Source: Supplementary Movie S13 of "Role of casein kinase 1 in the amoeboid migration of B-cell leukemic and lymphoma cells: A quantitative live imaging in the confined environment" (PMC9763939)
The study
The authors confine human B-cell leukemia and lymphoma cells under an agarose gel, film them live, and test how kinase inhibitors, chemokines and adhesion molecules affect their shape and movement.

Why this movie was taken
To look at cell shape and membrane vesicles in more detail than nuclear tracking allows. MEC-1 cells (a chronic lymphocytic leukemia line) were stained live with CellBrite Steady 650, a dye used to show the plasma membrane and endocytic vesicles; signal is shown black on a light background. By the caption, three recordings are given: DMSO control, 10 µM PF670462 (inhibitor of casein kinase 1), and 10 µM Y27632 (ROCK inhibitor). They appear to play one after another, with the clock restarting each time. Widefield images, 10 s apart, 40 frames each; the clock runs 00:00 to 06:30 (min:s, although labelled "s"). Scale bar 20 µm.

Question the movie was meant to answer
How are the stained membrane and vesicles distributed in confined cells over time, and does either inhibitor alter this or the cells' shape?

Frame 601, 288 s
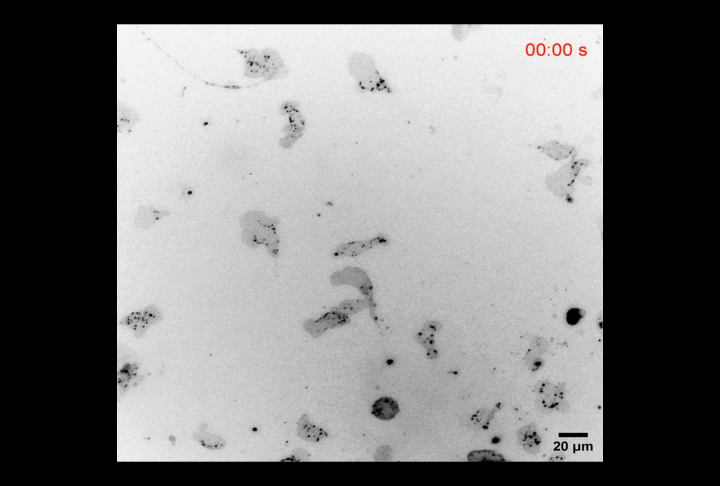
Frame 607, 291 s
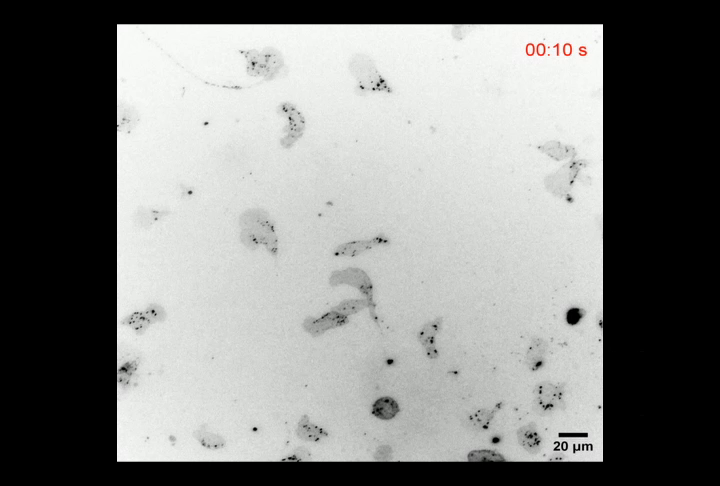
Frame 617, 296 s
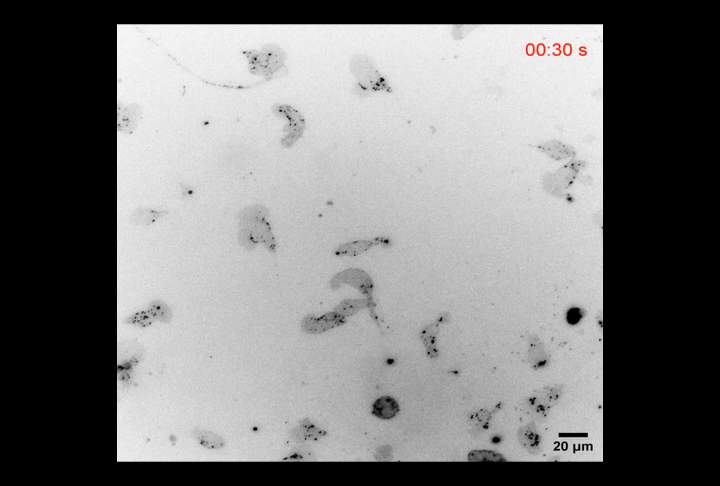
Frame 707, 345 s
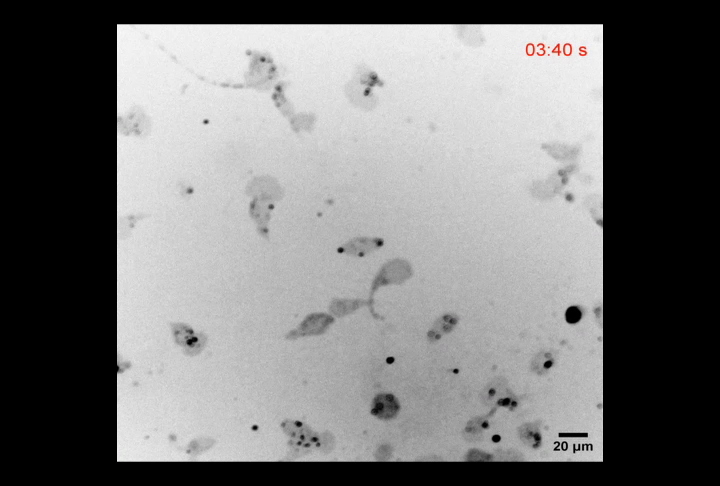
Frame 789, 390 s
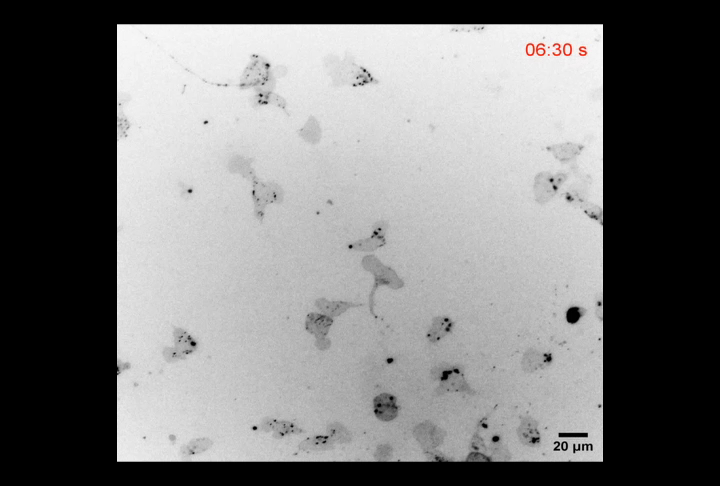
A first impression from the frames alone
A pale, vesicle-free lobe separates from a vesicle-rich body; the lobe may carry the nucleus. Seen: one continuous outline stretches, its waist thins to a thread, and by about 05:10 to 05:50 a vesicle-free piece lies apart from the vesicle-rich body. The notes put the pieces at about 250 and 210 µm², close to the earlier single outline of about 450 µm². In later frames the body lies nearer the upper left cell, as if recoiling once the link parted. Known: in migrating lymphocytes the nucleus usually sits ahead of the uropod, which holds the centrosome and much of the vesicle traffic. Inference: the pale piece is too large to assume it is an empty front. It could hold the nucleus, with the vesicle-rich body being the enucleated part. Weak rear release under ROCK inhibition with a front that keeps pulling is a plausible cause, but two parting cells or a late cytokinetic bridge remain possible.

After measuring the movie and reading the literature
Drug-treated leukemia cell tears into two pieces
With a contraction-controlling enzyme (ROCK) blocked, one crawling human leukemia B cell stretched until its front came off as a separate piece, probably without a nucleus, and one similar break in a related cell line left a crawling piece with no detectable DNA stain.

Two tests that the claim needs could not be run: a DNA dye on this very cell, and a separation rate against DMSO. What follows rests on one event here and one in a sister movie.

Migrating lymphocytes pull up their rear with RhoA-ROCK-driven contraction. When that is blocked the rear sticks and cells stretch; the source paper says so and adds that some form axon-like protrusions with moving lamellipodia at their tips. Can such stretching end in breakage?

In 1 of roughly 20 cells in the Y27632 field it did. The crescent cell straightens, spreads a fan, thins at the waist and parts. Its outline measures 264 µm² just before and 149 plus 115 µm² just after. The waist falls from 5.3 µm at 230 s to 1.9 µm at 310 s, then a gap opens. One outline therefore became two. The lobe shifts about 3.8 µm in 80 s and changes shape. The first reader's areas were nearly twofold too large, a few puncta remain in the lobe, and recoil is not shown.

The nucleus is unseen. The first reader favoured the lobe, and some measurements agree: the fan base was the widest part before parting, the two pieces have like inscribed circles, and in control cells the vesicle-free area includes the nucleus. Other evidence points to the rear. With Hoechst, Y27632-treated protrusions end in nucleus-free lamellipodia. In Video9, 1 HG-3 piece aligned by a thread with a rounded nucleated body loses the thread early and remodels until the film ends, with blue signal at background (11.7-11.8; nuclei about 185), although another cell partly hides the thread. Video12 has 1 small, faintly blue piece of unseen origin. I put an anucleate lobe at 0.62.

Cause is untested. I saw no such break in the DMSO or CK1-inhibited frames viewed, but these hold fewer cells, and my automated count was nominally higher in DMSO (12.6 against 3.5 per 100 nuclei), dominated by stationary specks. It supports nothing either way.

The paper reports the protrusions; neither figure of this experiment shows the break. The nearest paper opened shows dendritic cells rupturing into motile cytoplasts when microtubules or Lfc fail, and with Y27632 plus nocodazole. What is left as new is one event in each of two human CLL lines under Y27632 alone: a new case of a known kind. Filming with a DNA dye and CellBrite, and separations per cell-hour against DMSO, would settle it.

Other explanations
1. Lobe carries the nucleus and the vesicle-rich part is an enucleated rear (first reader). For: fan base widest before parting; vesicles sit behind the nucleus in controls; the lobe ends compact. Against: nucleus-free leading ends in the Y27632 Hoechst movies. About 0.28.
2. Two cells parting or late cytokinesis. For: similar piece sizes, no DNA dye. Against: total of only about 260 µm², one outline throughout, vesicles in one piece, no midbody-like spot seen. About 0.07.
3. Still joined by a thread below detection. Possible just after 310 s; unlikely by 350-390 s. About 0.1.
4. Focus or display artefact. The gap grows in sharper frames. Below 0.02.
5. Dying or blebbing cell. The lobe is flat with an active edge. About 0.03.
6. Separation unrelated to the drug (phototoxicity, chance collision with the upper-left cell, whose mask touches the body at 190-240 s and from about 340 s). Not excluded by 1 event.

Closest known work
Nearest opened: PMC7265309 (passages; Kopf 2020). Dendritic cells with disturbed microtubules rupture into motile pieces; Lfc-/- cells auto-fragment into migratory cytoplasts in over 25% of cells; Y27632 plus nocodazole also ruptures. Same: failed retraction and loss of coherence give motile pieces. Differs: mouse dendritic cells, mazes or collagen, competing protrusions; Y27632 alone in B cells not in the passages read. Left as new: one event each in two human CLL lines under Y27632 and agarose.
PMC13314484 (review, passages opened): DOCK8-deficient T cells shatter (cytothripsis); lethal, other pathway.
PMC4848558 (passages opened): Y-27632 elongates monocyte trailing ends; no severing in the passages read.
PMC13419584 (abstract opening only): motile neutrophil cytoplasts without nuclear signal in lung capillaries.
PMC10723291 (abstract opening only): Rac-pathway loss fragments a migrating worm leader cell.

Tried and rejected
The automated count of moving Hoechst-free objects gave 3.5 per 100 nuclei in MEC-1 Y27632, 12.6 in MEC-1 DMSO and 13.6 in HG-3 Y27632. Taken at face value, the MEC-1 pair runs against a drug effect; in DMSO the linked objects are near-stationary specks (shifts under about 10 px) and in HG-3 many are still-attached tips, so the detector fails as a test in either direction. Otsu nuclear area (199 µm²) is inflated by widefield blur; taken literally, neither piece (115 and 149 µm²) would fit such a nucleus, so it is not used. Lobe darkness as a thickness test did not discriminate. The Video12 piece is small (23-27 dark px); its blue excess of 17-21 is above background (11-12) though far below nuclei (about 142), so faint DNA or spill-over is not excluded. A first segmentation run returned no output.

